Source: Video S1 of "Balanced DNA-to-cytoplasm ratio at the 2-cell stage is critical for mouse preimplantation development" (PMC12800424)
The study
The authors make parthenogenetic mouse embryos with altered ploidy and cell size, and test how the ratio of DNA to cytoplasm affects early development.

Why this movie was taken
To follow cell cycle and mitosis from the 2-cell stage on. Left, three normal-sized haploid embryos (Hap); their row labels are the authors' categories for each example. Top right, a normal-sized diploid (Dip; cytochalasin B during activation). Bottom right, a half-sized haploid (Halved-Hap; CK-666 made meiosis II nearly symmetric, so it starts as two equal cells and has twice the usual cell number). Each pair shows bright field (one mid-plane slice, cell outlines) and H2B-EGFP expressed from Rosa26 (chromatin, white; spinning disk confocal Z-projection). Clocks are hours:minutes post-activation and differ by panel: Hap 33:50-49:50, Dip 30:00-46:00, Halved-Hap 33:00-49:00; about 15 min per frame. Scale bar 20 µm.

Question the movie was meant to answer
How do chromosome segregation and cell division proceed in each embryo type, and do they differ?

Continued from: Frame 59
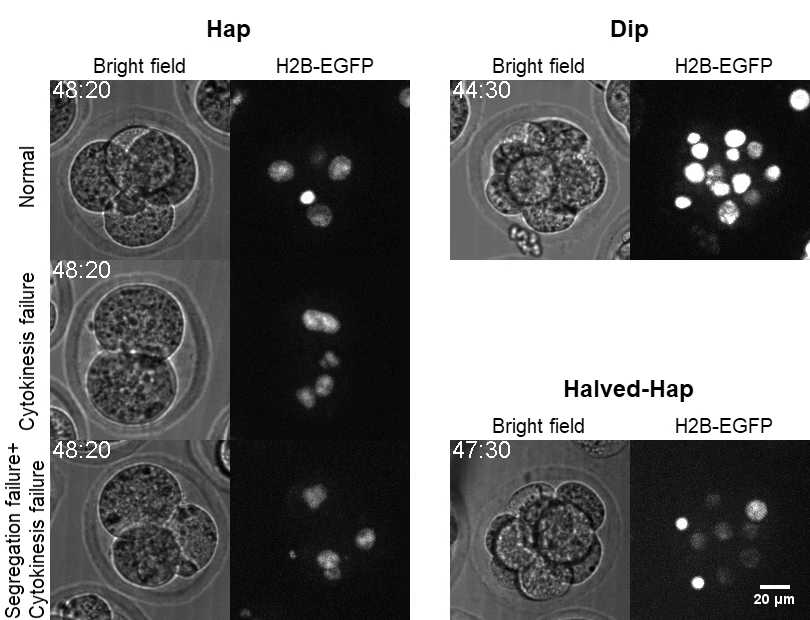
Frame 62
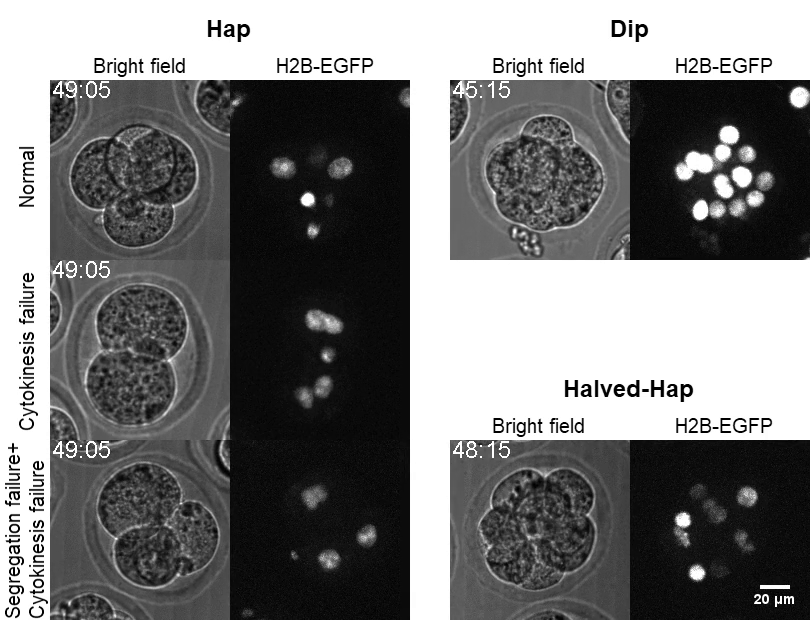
The Dip recompacts as its fourth cleavage ends, answering what I left open: loss of smoothness was temporary. By 44:45 much of the outline is already smooth, and by 45:15 at least 14 rounded nuclei are visible, near the 16-cell stage. One cell still bulges outward. Falling mitotic cortical tension probably lets adhesions spread the daughters again.

In the "Normal" Hap, one blastomere, a daughter of this embryo's earlier division, enters its next mitosis nearly 12 hours after its birth. Its nucleus condenses at 48:35, draws into a jagged plate-like band at 48:50, then gives one compact mass and a fainter body on either side of that band at 49:05. This could be anaphase with one set deeper, but no furrow is evident.

In the Halved-Hap, both new sets enlarge into daughter nuclei, and mitosis spreads. The dim plate resolves by 47:45 into two compact bodies on either side of its position, a second completed segregation. An irregular mass condenses beside one new daughter at 48:00, and another begins to form a bar across the embryo at 48:15.

The upper binucleate cell's mass resolves into two touching lobes, supporting contact over fusion. The lowest Hap remains in interphase.

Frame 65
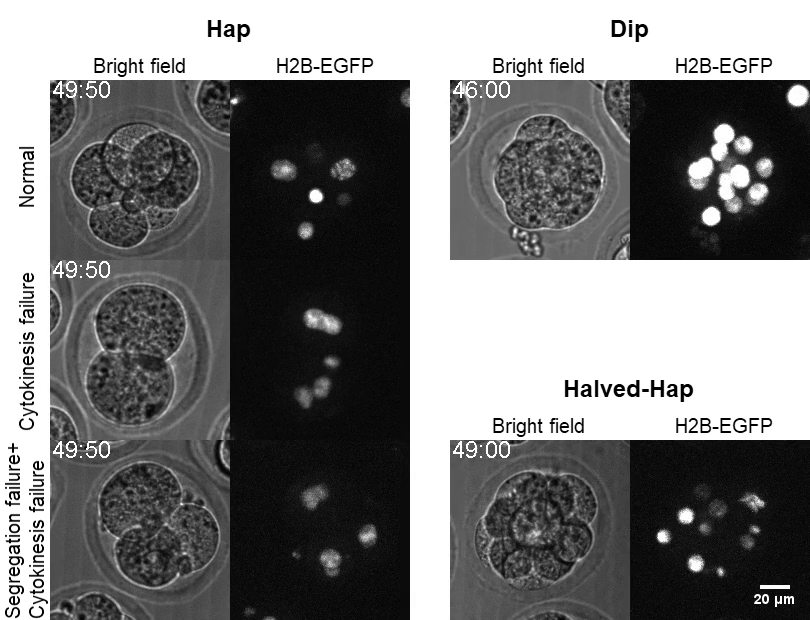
The "Normal" Hap completes another division, confirming the anaphase I suspected. By 49:20 its two chromatin sets are compact and well apart, with a furrow between the daughters, and by 49:50 the brighter set has become a rounded nucleus while the deeper one stays faint. A sister nucleus turns granular at 49:50, probably prophase.

The Halved-Hap's wave of mitosis continues. The irregular mass splits at 48:30 and its products move apart by 48:45. Across the embryo, a bar-like plate at 48:30-48:45 is replaced at 49:00 by two small sets on either side of its former position, probably anaphase. Four of its eight cells have thus separated their chromosomes since 46:45. A fifth nucleus condenses from 48:45 and has scattered chromosomes by 49:00, probably prometaphase, so its outcome is unseen.

The Dip recompacts further around interphase nuclei, with one cell still bulging. The binucleate embryo remains undivided. In the lowest Hap, chromatin beside a daughter nucleus is probably polar-body material again, and the tiny body between the daughters' nuclei is still present.

These examples thus separate three haploid outcomes: normal division, lost cytokinesis after segregation, and failed segregation with an abortive furrow. The Halved-Hap shows no obvious failure, but one embryo cannot establish a rescue.

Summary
Cleavage partitions egg cytoplasm as successive spindles separate replicated maternal chromosomes and furrows divide blastomeres. The Dip's two blastomeres divide at 32:15-32:45, all four cells divide again from 37:45 to about 39:15, and it compacts at about the 8-cell stage by 42:30. Compaction loosens during the fourth cleavage (43:45-44:30), then largely recovers. The "Normal" Hap completes its 2- to 4-cell transition between 35:50 and 38:35, and one blastomere divides again at 48:35-49:20.

In the "Cytokinesis failure" Hap, both blastomeres separate their chromatin at 40:35-41:05 but are whole and binucleate by 41:50. In the lowest Hap, one blastomere divides from 39:35, leaving a tiny chromatin body between its daughters' nuclei from 40:35 to the end. Its sister condenses by 41:05, scatters its chromosomes, notches its surface at 42:50-43:05 and returns to one nucleus in one round cell by 43:50. The Halved-Hap goes from four cells to about eight between 33:30 and roughly 37:00, then resumes mitosis from 46:45: four cells separate their chromosomes by 49:00 and a fifth is unfinished.

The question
The movie answers partly: it shows clearly how divisions differ among these examples, but not how often. The Dip segregates and divides repeatedly (32:15-32:45, 37:45-39:15, 43:45-45:15). A full-sized haploid can do so too (36:35-37:05, 48:35-49:20), but can also lose cytokinesis after segregation (40:35-41:50) or leave mitosis without either, after an abortive furrow (41:05-43:50). The Halved-Hap shows successful divisions (33:30-34:15, 46:45-49:00) and no obvious failure, which is compatible with the DNA-to-cytoplasm ratio mattering more than ploidy alone. One selected embryo cannot establish that. Projections could also hide lagging chromosomes, and spindles and contractile rings are unlabelled.

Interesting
1. Interphase between the second and third cleavages lasts about 12 hours in dividing haploids, including the Halved-Hap, versus 5-6 in the Dip. The Dip is the outlier: its 8-cell stage lasts about 5 hours, against 7.0 in fertilised mouse embryos (PMC8096435), and the study's tetraploid from doubled cytoplasm takes about 12 and 11 hours for its 4- and 8-cell stages. Its nuclei also re-expand in fewer frames after anaphase. Its clock runs in even 15-minute steps, but the true frame interval should be checked before ploidy is credited. Confidence is low. Test with matched acquisition and PCNA or FUCCI reporters.

2. The Halved-Hap stays uncompacted at about eight cells, whereas the Dip compacts near that number. Because the Halved-Hap began as two cells, compaction may follow cleavage rounds or developmental time rather than cell number; morphogenesis in myosin-mutant mouse embryos also keeps time despite altered cell number (PMC8096435). Confidence is moderate for the contrast, low for the cause. Test with E-cadherin imaging and tension measurements in halved diploids.

3. Three full-sized haploid blastomeres begin to deform yet end undivided: two after segregation, one with its chromosomes never separated. This suggests that spindle and furrow can fail separately. In the study's tubulin movie, monopolar-like, asymmetric and small spindles all precede haploid cytokinesis failure, and the monopolar-like one likewise leaves a single nucleus. The failures are clear, the cause here a guess. Image spindle, RhoA and myosin together, then follow whether binucleate cells form one shared spindle.

4. The tiny chromatin body between one dividing haploid's daughters persists for about nine hours, as a micronucleus from a lagging chromosome would. If so, even a blastomere that divides may segregate imperfectly. Confidence is moderate that it is real, low for its origin, since polar-body fragments lie nearby. Test with lamin and centromere markers.

